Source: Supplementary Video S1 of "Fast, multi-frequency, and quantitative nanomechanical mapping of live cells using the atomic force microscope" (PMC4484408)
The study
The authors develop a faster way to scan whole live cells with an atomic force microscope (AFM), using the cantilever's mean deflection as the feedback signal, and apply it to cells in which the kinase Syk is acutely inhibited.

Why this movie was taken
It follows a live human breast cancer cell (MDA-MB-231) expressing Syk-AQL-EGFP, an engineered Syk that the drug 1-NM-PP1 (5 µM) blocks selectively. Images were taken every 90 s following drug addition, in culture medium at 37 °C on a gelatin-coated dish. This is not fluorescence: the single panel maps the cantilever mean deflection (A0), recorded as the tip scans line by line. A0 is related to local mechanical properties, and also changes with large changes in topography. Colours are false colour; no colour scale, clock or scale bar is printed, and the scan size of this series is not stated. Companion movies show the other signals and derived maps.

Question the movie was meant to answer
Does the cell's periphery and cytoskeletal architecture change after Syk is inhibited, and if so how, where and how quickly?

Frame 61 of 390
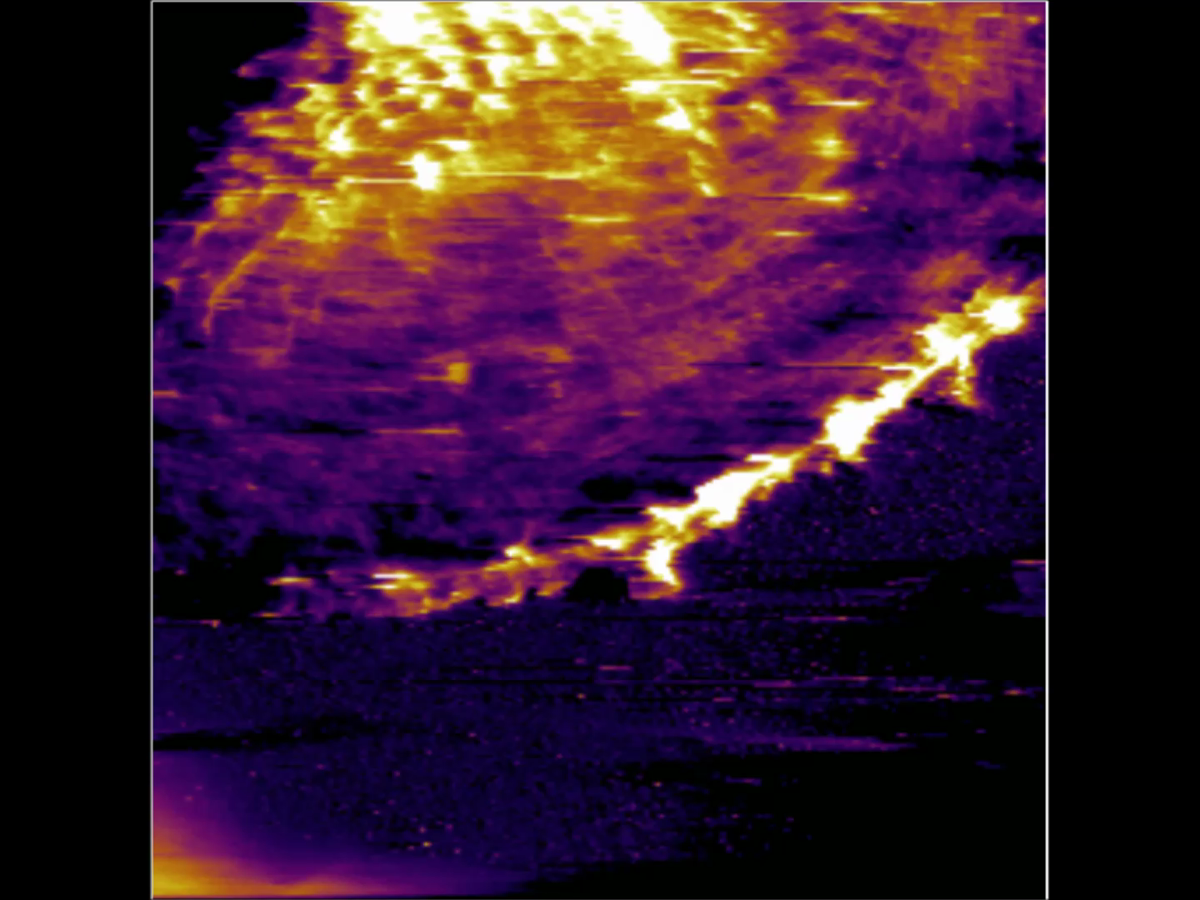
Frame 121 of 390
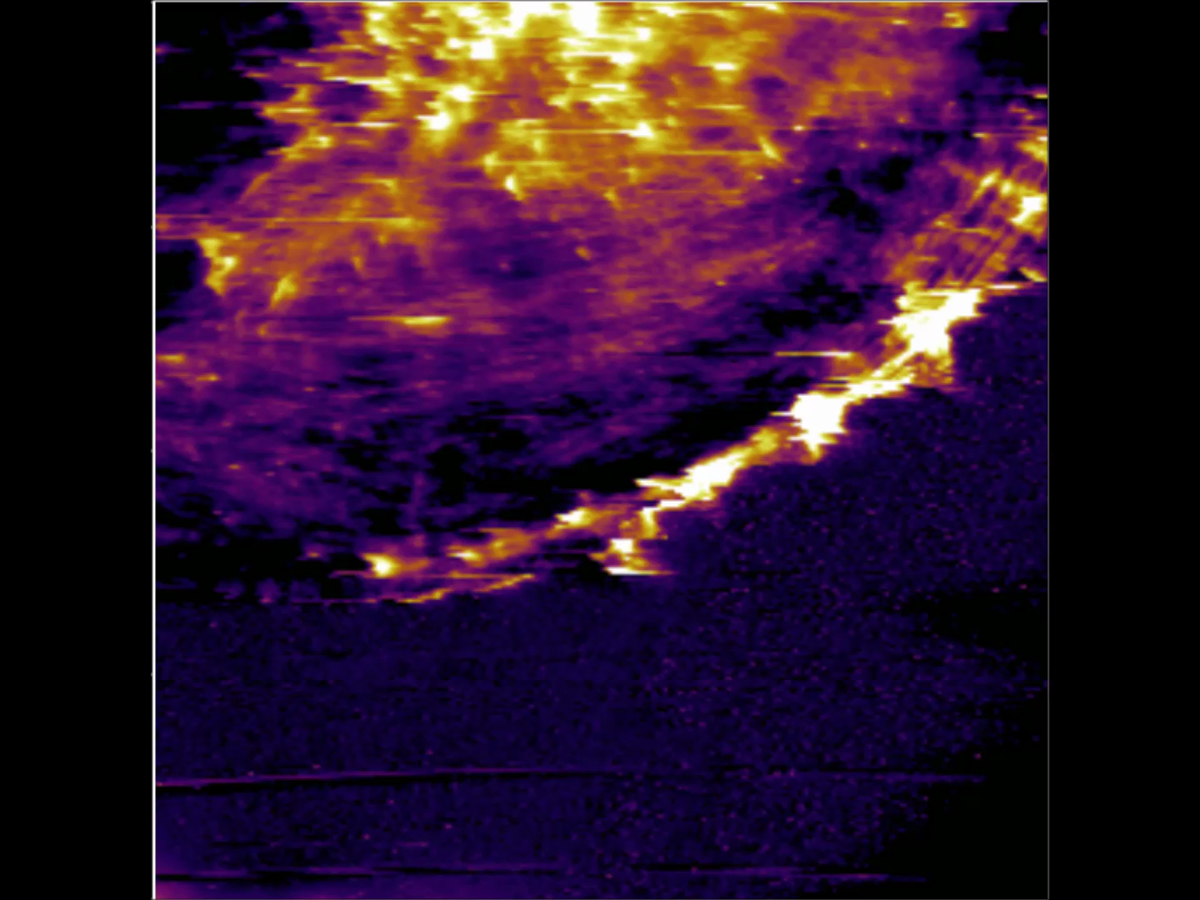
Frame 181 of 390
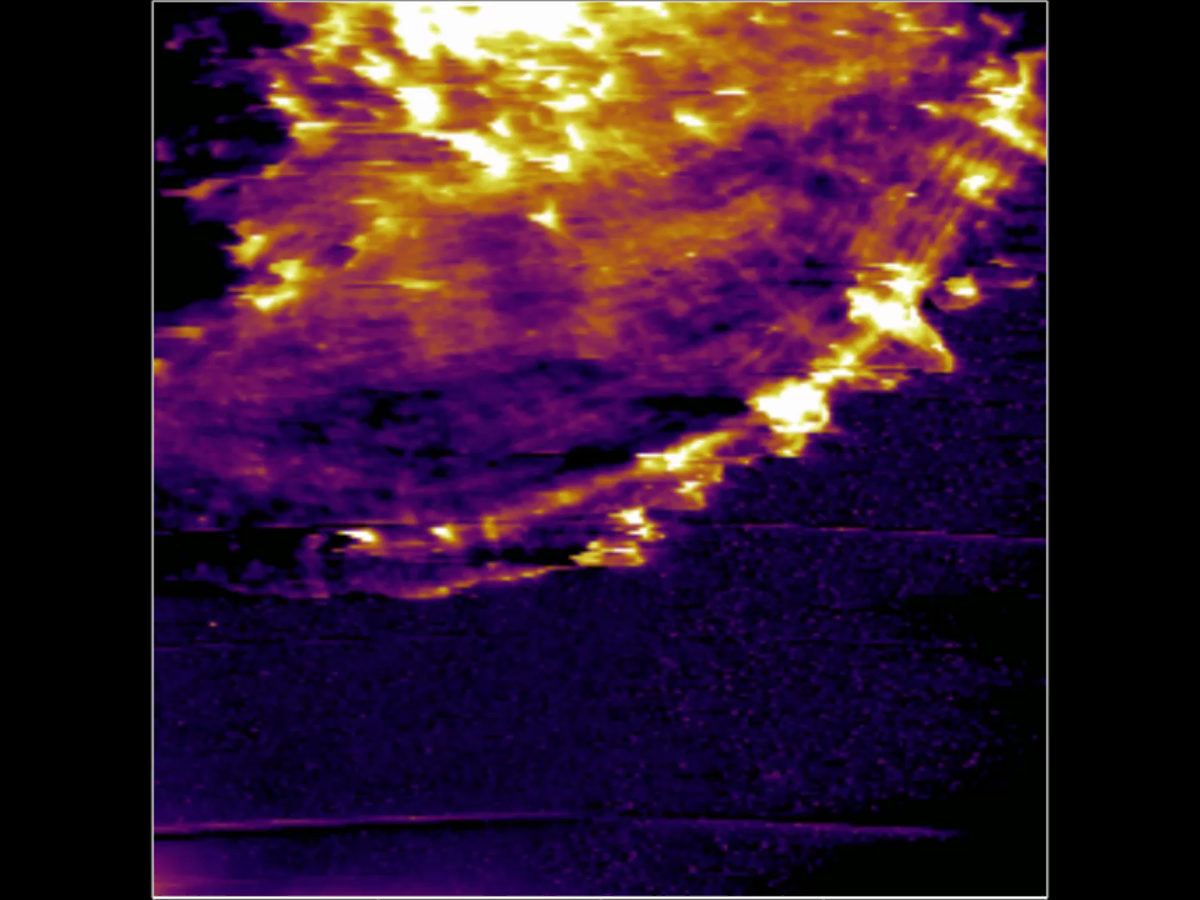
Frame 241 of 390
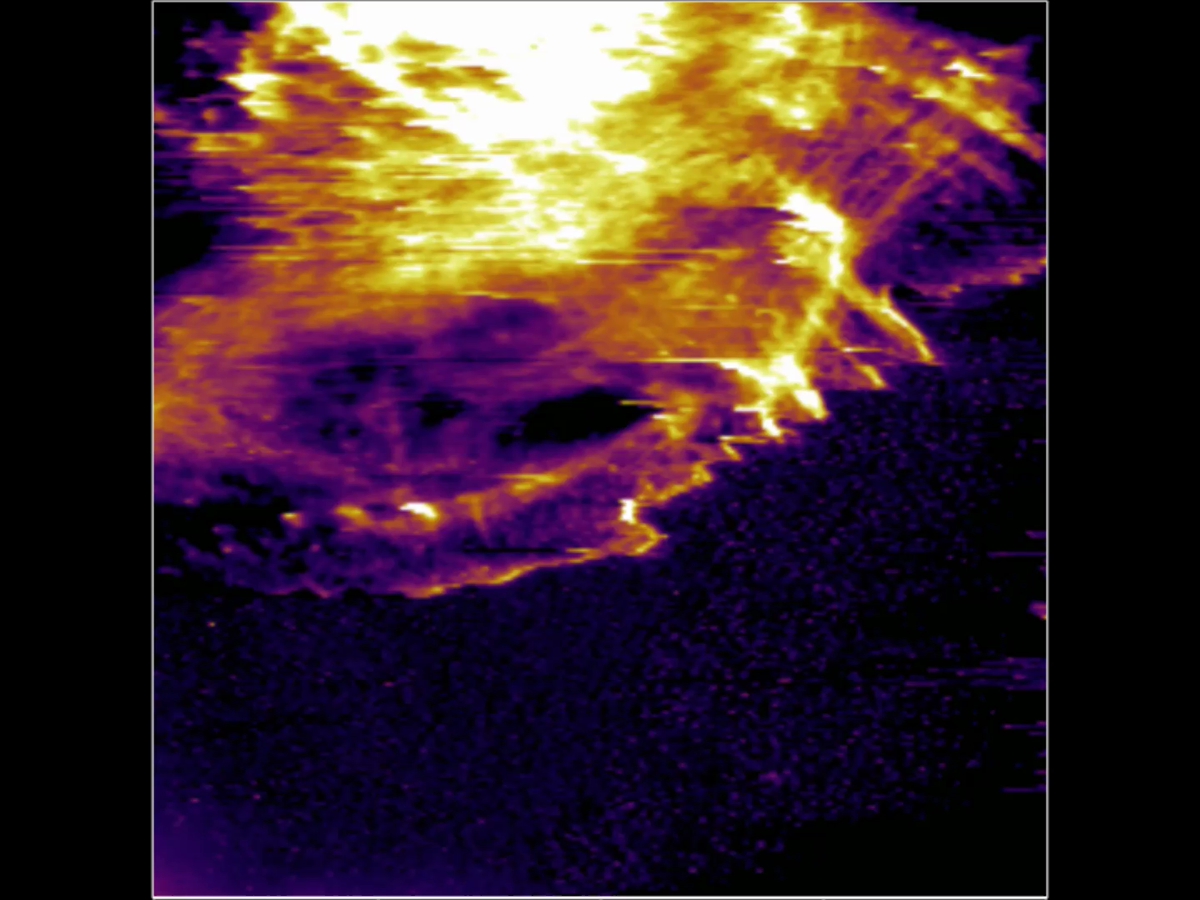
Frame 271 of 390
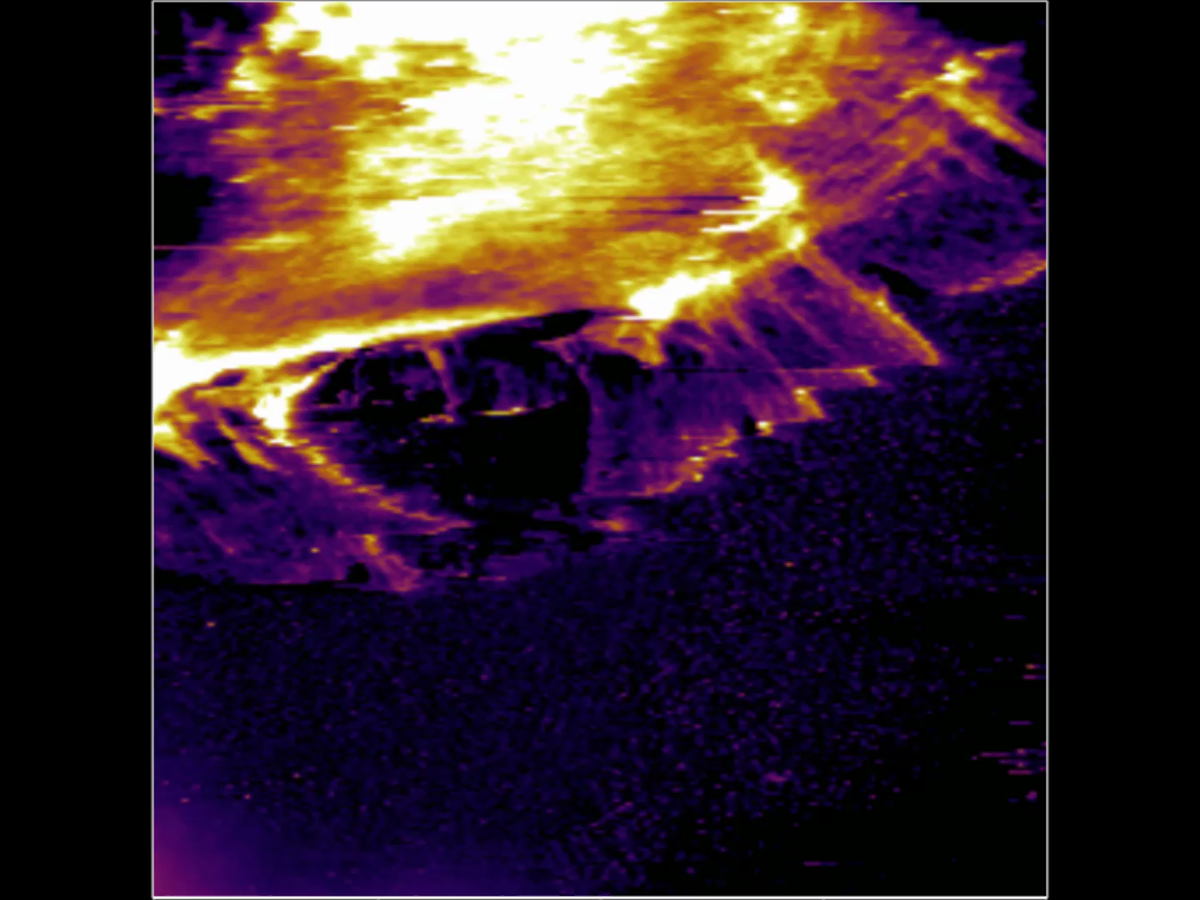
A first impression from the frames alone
Retraction may be steady creep with a single burst, and the uneven scan-to-scan steps may come from alternating scan direction. By eye, the junction moves about 29% of the scan width inward along a nearly straight path. Its early steps alternate small and large (roughly 13, 23, 15, 24 and 17 close-up pixels), followed by two large steps of about 49 and then slower movement. Scans 61, 121 and 181 carry line artefacts on the dish that the scans between them largely lack, which suggests that alternate scans differ, perhaps by up and down slow-axis direction. If so, a row about a third of the way down is revisited at alternating short and long intervals, not every 90 s. Correcting for that would make the creep nearly constant before and after one burst between about 211 and 271. This would weaken the notes' 'more in the second scan' and 'slight creep, then jump' readings. It would suggest constant contraction against viscous or adhesive drag, interrupted by one failure. The positions are eye estimates and the scan direction is a guess.

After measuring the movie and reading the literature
Cell edge's jerky retraction is partly scan timing
In one cell, the microscope seems to have scanned alternately upwards and downwards, which makes the edge's retraction look more jerky than it was; after correction one junction moves at nearly constant speed for four steps, speeds up about fourfold once, and then slows again, although most other parts of the cell do not become steady.

First, what could not be tested. Scan direction is inferred from pixels because the file headers are not available, and there is one cell, one burst and no vehicle or unscanned control. The cause of the motion, including any role of Syk, is untested. Constant creep over the whole cell was tested and failed.

What is seen. The movie is 13 still scans. If scanning alternates up and down, the top of the picture is revisited alternately almost at once and after nearly two scan times, while mid-height is revisited evenly. Top strips of successive scans alternate between alike and unalike in 6 of 6 movies, all channels of the same scans. Flow alternates three- to fourfold near the top and little near mid-height. Above mid-height, row time stamps make motion steadier than one-way timing in 100 of 111 tracked points. Below it they do so in only 14 of 55 in S1 and 0 of 20 in S2. An idle gap at one turn would help there but hurts the junction band, so alternation is the main effect but not the full account.

The junction. Its four steps from 91 to 211 become 12.3, 12.1, 11.3 and 13.2 px per scan time, a variation of 0.06 instead of 0.27. Half of 50 jittered seeds completed these steps, and all 25 agree. The step before them, 61-91, is too slow in S1, though not in S2 or S5. S2 and S5 do not independently establish constancy. Only 43 of 166 points across the S1 field become steady, so the claim is limited to this junction.

The burst. The junction then moves at 24 and 50, and afterwards at 11.6, 8.0 and 10.2 px per scan time. This does not depend on the correction: between short intervals of the same kind, 22 of 28 nearby points more than double their step against 181-211, and 25 of 31 against 121-151. Far points do so in 76 of 172 and 23 of 174. The burst is therefore strongest at the junction but not strictly confined to it. It coincides with the sheet opening into a hole and fan. Anchor failure is a reasonable inference, but tip-induced tearing is not excluded.

In print. The source paper reports arcs, retraction and adhesion release; its text, Figure 6 and supplementary pages 22-24 give no scan direction, track or speed in what was read. The nearest opened paper, PMC10760460, uses up and down scans to correct drift. What remains new is a timing correction for this series and the course of one junction. Anyone measuring speeds from these movies should use row times.

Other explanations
1. True stop-and-go with one-way scanning. Against: alternation depends on height and top strips alternate in 6 of 6 movies. For: lower rows fit one-way at least as well in S1 and S2. 0.04.
2. Drift as main cause. Against: spur tip nearly static in 3 of 4 intervals. For: the fourth, 11.6 px. 0.03.
3. Alternation plus a turn-around gap or real speed changes. For: mid-height ratios exceed prediction, lower rows prefer 0.2-0.7T in S1 and S2. Against: the S1 junction prefers 0-0.1T. The burst step 241-271 is unchanged by a gap. 0.45.
4. Burst is a feature-identity error. For: 211-241 has NCC about 0.6 and changed shape. Against: 241-271 matched by 38 of 50 seeds in S1 (52.3 px/T) and 42 of 50 in S2 (52.4); S5 only 4 of 50 (85.1). 0.1.
5. Whole-cell surge. For: 76 of 172 S1 points beyond 80 px more than double against 181-211, and 73 of 87 in S5. Against: only 23 of 174 (S1) and 33 of 71 (S5) against 121-151, and medians fall with distance. 0.3.
6. Tip-induced tearing, or spontaneous retraction, rather than Syk loss. No vehicle or unscanned control; untested. 0.35 for a contribution.

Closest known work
PMC10760460 (unDrift, passages opened), nearest for the timing: same use of consecutive up and down SPM images with opposite distortion; it corrects drift, not motion of a live cell.
PMC7592071 (passages opened): pixels of one AFM frame are acquired at different times; single molecules, Kalman smoother, no alternating revisit time in the passages read.
PMC2535565 (passages opened), nearest for the biology: retrograde flow (0.5-7 um/min lamellipodium, 0.05-2.5 lamellum) slows at new adhesions; spreading cells by phase contrast, no burst on anchor loss. Speeds cannot be compared because the field size here is unstated.
PMC4484408 (source, opened): same movies, no kinetics or scan timing.
PMC4714978 (search abstract only): centripetal arcs fuse and pull on adhesions.
Left as new: the row-time correction of this series, the missing scan, and the junction's corrected course in one cell.

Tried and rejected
Constant creep across the cell: rejected; only 43 of 166 S1, 6 of 35 S2 and 16 of 76 S5 tracks have corrected CV<0.2. In the junction's row band (0.25-0.4) 18 of 35, 4 of 7 and 3 of 9.
Cable bulge Q (f 0.46) stays irregular: 13.0, 6.3, 7.7, 7.3, 16.1 px/T; with 61-91 included the junction is not constant (3.0 px/T first).
S5 single-seed junction track irregular (CV 0.52 against 0.65 uncorrected); S2 lost after one step.
A round patch near the top (f about 0.1) gave irregular corrected speeds in S5 and S2 (S2 CV 0.79 corrected, 0.15 one-way), against the correction, though steps of 4-7 px over very short intervals are poorly determined.
Row slope of strip correlation not discriminating. One-way and opposite-phase timing rejected above mid-height only. My earlier "mainly local" burst is narrowed to "strongest at the junction".

